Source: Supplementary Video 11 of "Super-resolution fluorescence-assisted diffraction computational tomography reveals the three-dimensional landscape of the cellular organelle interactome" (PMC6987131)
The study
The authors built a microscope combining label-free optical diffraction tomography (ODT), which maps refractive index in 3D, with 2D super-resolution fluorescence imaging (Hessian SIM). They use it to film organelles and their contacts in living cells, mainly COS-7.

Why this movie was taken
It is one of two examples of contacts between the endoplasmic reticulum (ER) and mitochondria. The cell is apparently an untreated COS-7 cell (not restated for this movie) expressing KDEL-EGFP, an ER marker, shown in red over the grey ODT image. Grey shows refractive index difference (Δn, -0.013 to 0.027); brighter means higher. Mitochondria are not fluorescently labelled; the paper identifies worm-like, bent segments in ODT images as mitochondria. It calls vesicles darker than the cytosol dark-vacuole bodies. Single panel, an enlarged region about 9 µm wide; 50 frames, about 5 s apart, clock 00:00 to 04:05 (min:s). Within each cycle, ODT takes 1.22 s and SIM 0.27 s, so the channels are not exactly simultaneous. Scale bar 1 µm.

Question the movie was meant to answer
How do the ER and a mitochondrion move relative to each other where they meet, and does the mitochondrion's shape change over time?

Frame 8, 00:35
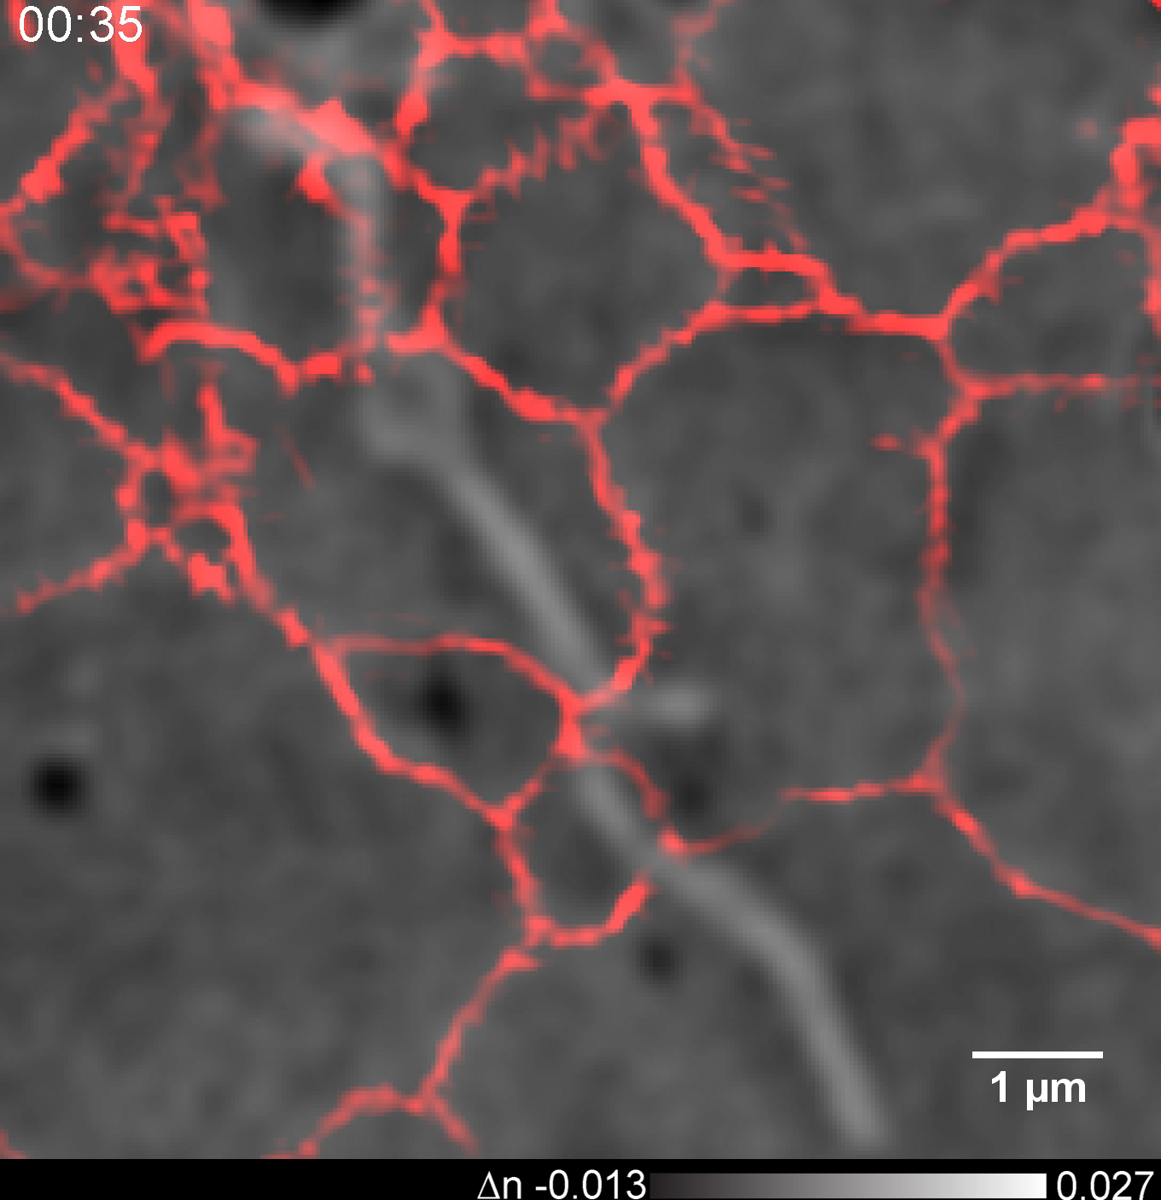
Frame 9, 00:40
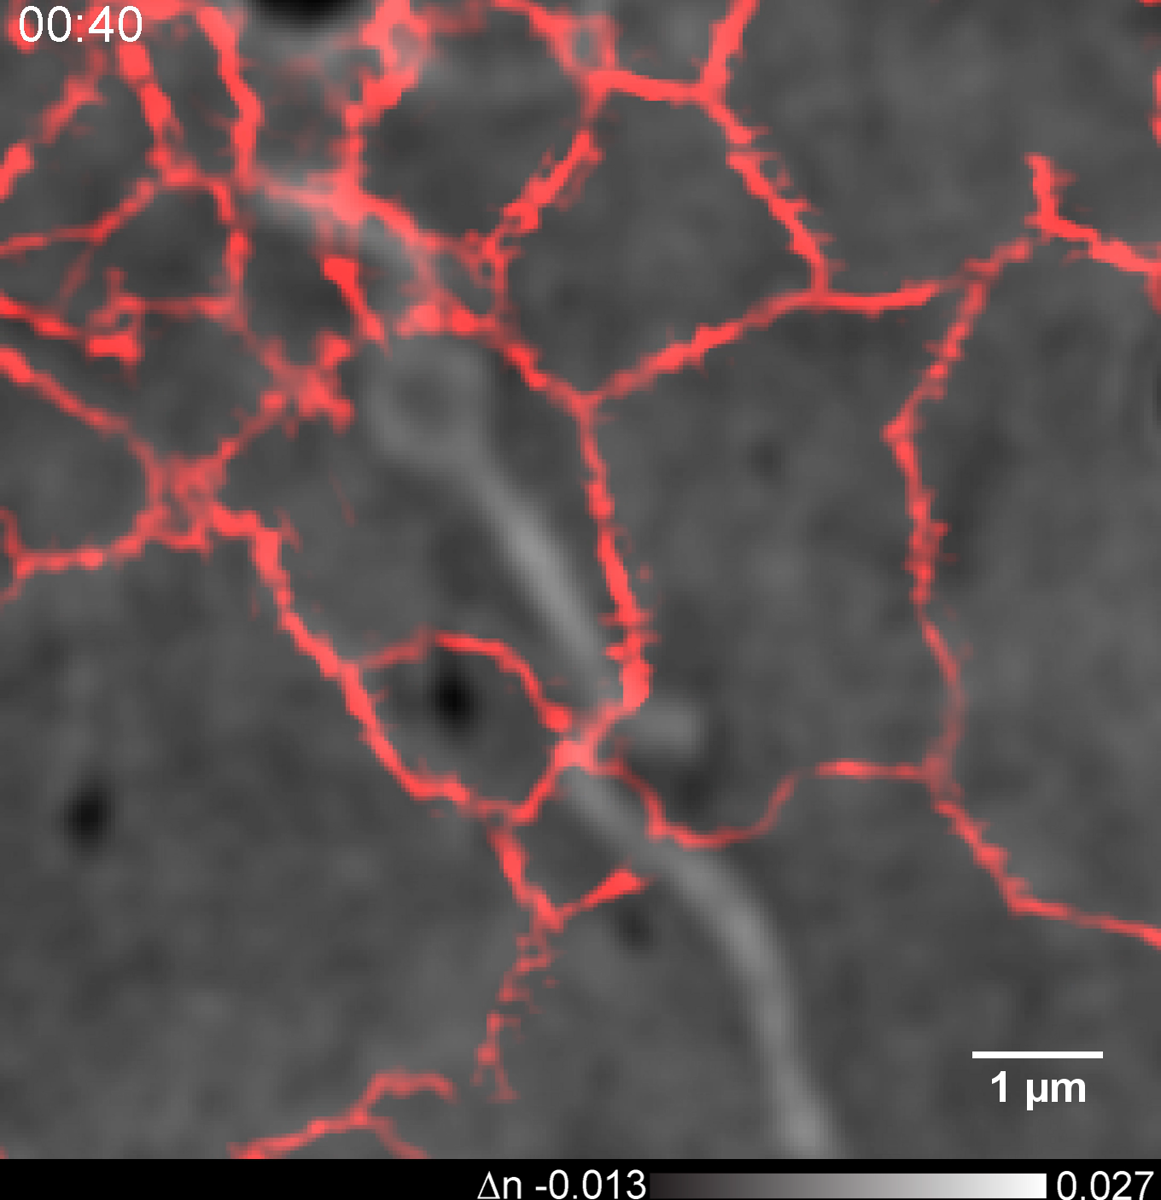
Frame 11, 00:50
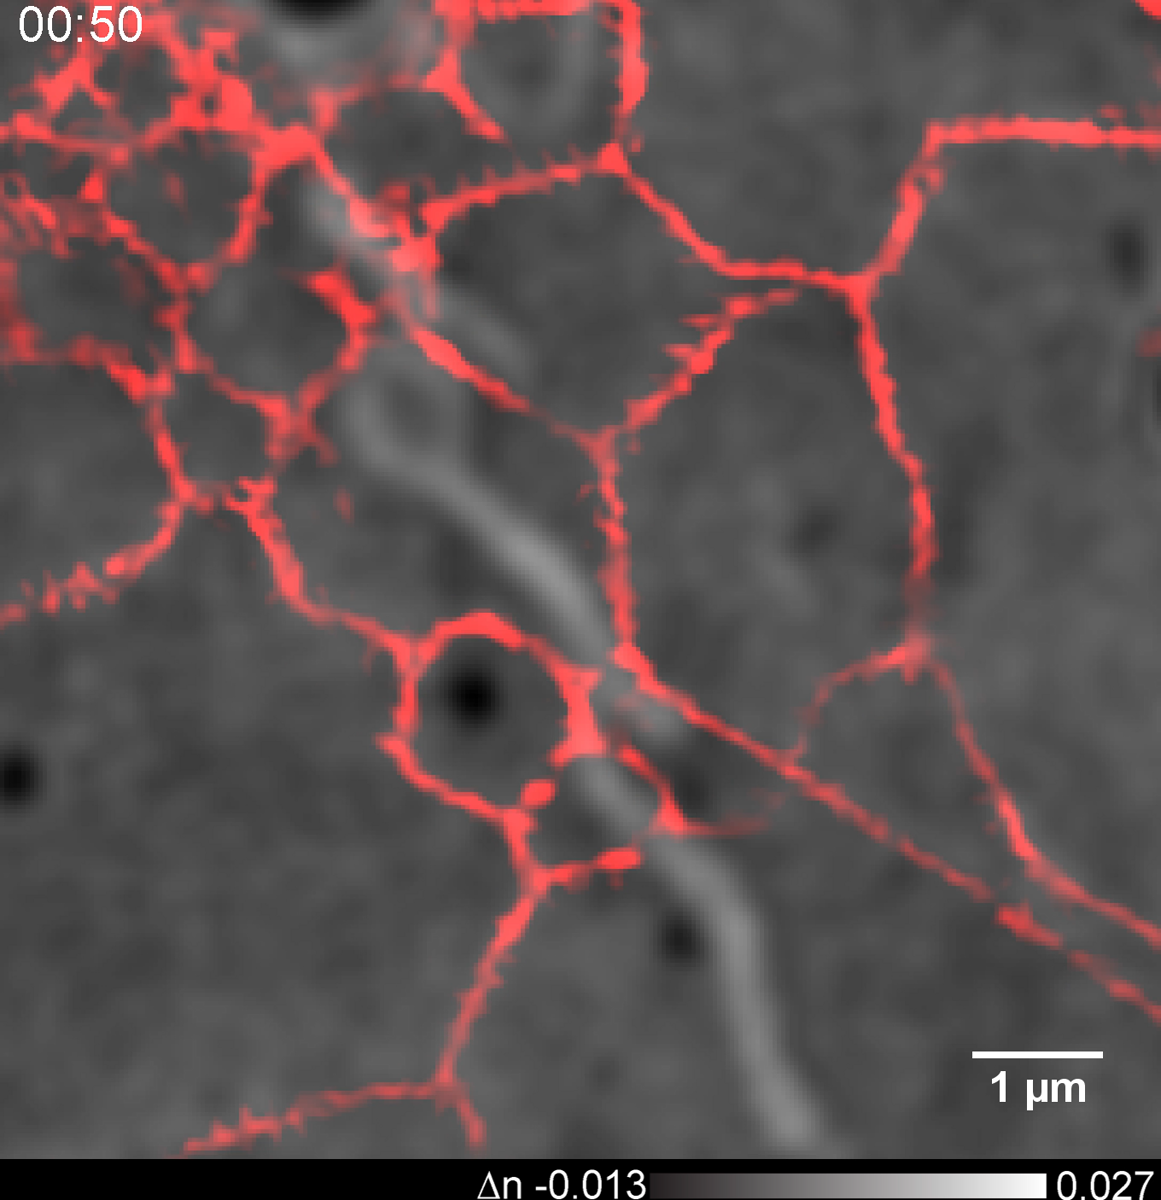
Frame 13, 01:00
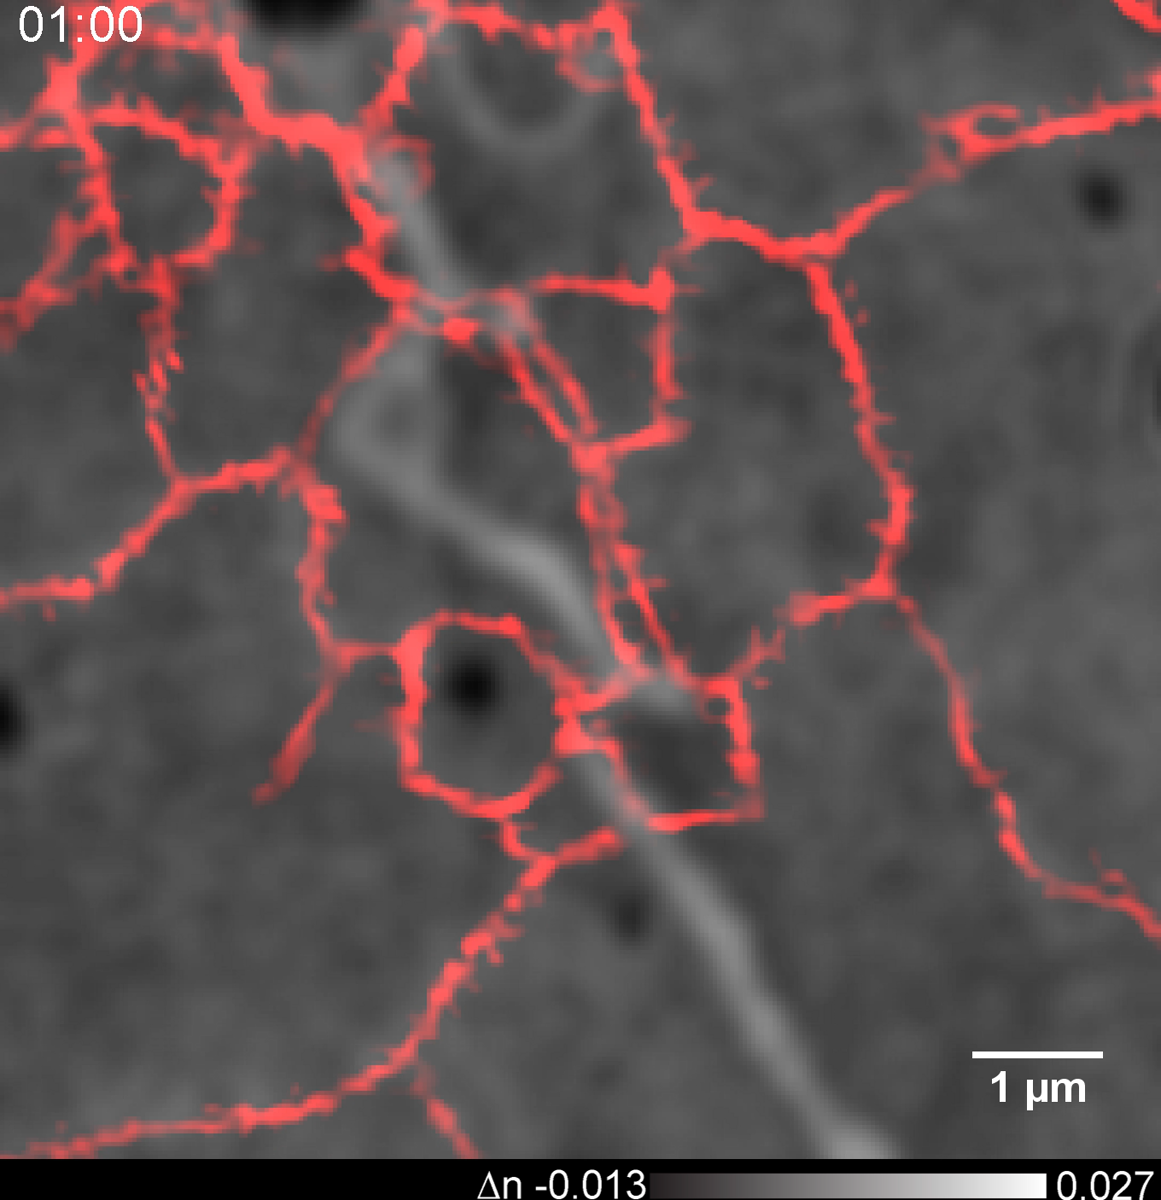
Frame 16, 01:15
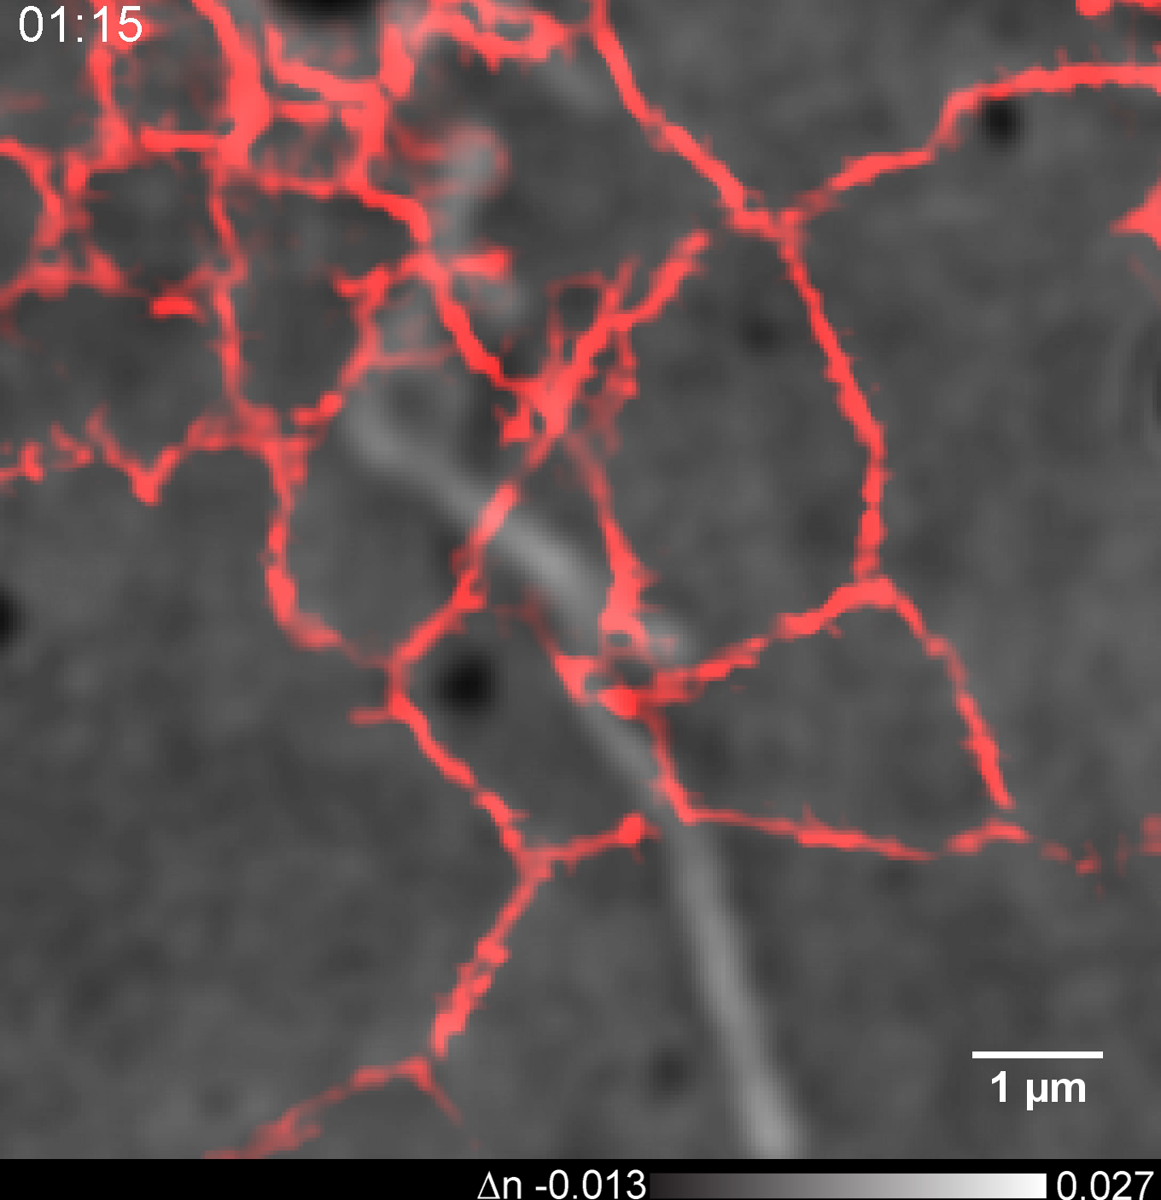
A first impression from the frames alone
One thread becomes two after a side knob forms at an ER junction; the break may predate the visible gap. Frames: the thread is smooth through 00:25. By 00:35 a short side branch stands at an ER crossing, and it later lines up with the upper shaft as that shaft's rounded end, while the lower shaft begins slightly to one side. The link is a dim neck under ER until 01:40, is at cytosol level at 01:45, and the upper end then draws back. Known: ER tubules often mark mitochondrial division sites. Inference: either a slow division that ends at 01:45, or the ends separated near 00:30 and stayed side by side under ER for over a minute. The second reading would mean that the visible gap reports release of two held ends and not scission. Two mitochondria abutting from the start remain possible.

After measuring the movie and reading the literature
Mitochondrion's visible break may be delayed end release
In one filmed case, a mitochondrion shows a thin side arm where it meets the endoplasmic reticulum and is in two pieces about 75 seconds later, but the images cannot say when it was actually cut.

This is one event in one cell, and the test that would date the cut, a matrix marker or the full 3D stack, is not available.

A long mitochondrion lies across the ER network as one smooth thread until 00:25. By the next frame a thin, dim arm, traced at 1.4 um, stands where the thread crosses the ER. The first reader's sheet skipped this frame, so only the shortened knob at 00:35 was seen. At 00:30 the coil at the top of the thread looks pulled straight; it re-forms 5 s later as the arm shortens and thickens. A pull and recoil would explain this, but no motor is imaged, and arm signal is kept only within a factor of two. The arm is too bright to be ER and is seen in frames 7-17.

The knob becomes the rounded end of the upper shaft, and at 01:45 there is cytosol between the pieces. Length matching puts the split beside the dark body, where the earlier thread was not thin. The link is within 0.1 um of ER in 13 of 15 frames, against 38% of the thread on average; this is association, not cause.

When was it cut? The link does not fade steadily: it dips at 01:00 and 01:20, recovers, and is gone at 01:45. That favours ends sliding against each other. Against it, the link stays above cytosol level in all 15 frames from 00:30 to 01:40, and focus, motion or refusion could make it fluctuate. The useful control comes later in the same movie. The separated ends meet again between 02:40 and 02:55; touching, they look at least as well joined as before the gap, in one frame with a similar overhanging knob, and at 02:45 a link of 22 is read across a visible gap. So a grey link does not prove continuity. The break may lie anywhere from 00:30 to 01:45, and two mitochondria abutting from the start remain possible (about 20%). Neither of the reader's dates is established.

The source paper reports this movie as ER-guided scission, and Fig. 4b prints the arm and knob without comment. Held tips released after division are published in yeast, resolving in 15-60 s; tubules at ER contacts and tubule fission in COS-7 cells are also published. None of 4 other movies opened showed the sequence, though only one was comparable. What remains is a single example of known behaviour and a warning about dating fission from a visible gap.

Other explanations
1. Late scission after slow thinning, between 01:30 and 01:45. For: link always above cytosol level until 01:40, gap at 01:45, upper end then draws back. Against: link lowest at 01:20, not monotonic. About 33%.
2. Two mitochondria abutting end to end from the start. For: ends touching again at 02:40 and 02:50 look joined with no fall to cytosol level. Against: no dip or kink at the length-matched position in frames 1-2; signal not doubled in frames 1-6, which argues only against a long overlap. About 20%.
3. Another end or tubule entering from another plane at 00:30. For: single plane. Against: arm stays joined to the upper shaft about 50 s and becomes its tip. About 8%.
4. Motion ghost or ER seen in ODT. Against: present in frames 7-17 and brighter than ER. About 2%.
5. As a cause rather than an alternative: a dark body dragging the tip. A dark spot near (690,795) lies below the knob but sits there in frames 1-6 too. Unlikely.

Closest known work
Nearest: PMC3654481 (opened; yeast). After ER-associated division, separate tips can stay tethered to a shared ER segment and Gem1 is needed to resolve them; wild-type constrictions resolve into separated tips in 15-60 s. Same idea as 'release and not scission', similar timing. Differs: yeast, matrix and ERMES labels, no side arm.
- PMC10998583 (opened; COS-7): a thin tubule drawn out by force is cut at the body-tubule junction or within it, with ER wrapping; 14.3% of COS-7 fissions; tubules may instead retract. Differs: here the tubule shortens to a knob and the break is on the old shaft beside it.
- PMC7478960 (opened): KIF5B-driven tubules start mostly at ER-mitochondria contacts, also in Cos-7.
- PMC3359327 (opened): fission-then-fusion pairs are common, covering re-contact.
- PMC9725753, PMC10052876 (not opened; openings only): fission and fusion share ER-marked nodes, or branch points and tips.
What is left as new: one label-free mammalian example with a side arm before the gap.

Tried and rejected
- Neck brightness as a clock for scission: failed its own control; separate ends read 22 across a visible gap (frame 34) and 29.5-35 when touching, against 10-27.5 in frames 8-21.
- Signal doubling as a test for two overlapping mitochondria before 00:25: none found, but no positive case was run, so short or out-of-plane overlap is not excluded.
- Pre-existing thin spot as the split site: length matching puts the split elsewhere.
- Conserved arm signal as proof of one retracting tubule: values vary 630-1248, too loose.
- Dark body carrying the arm tip: spot already there in frames 1-6.
- ER or overlay bleeding into grey: excluded.
- Repeated frames: none; consecutive differences 3.6-5.4 grey levels.

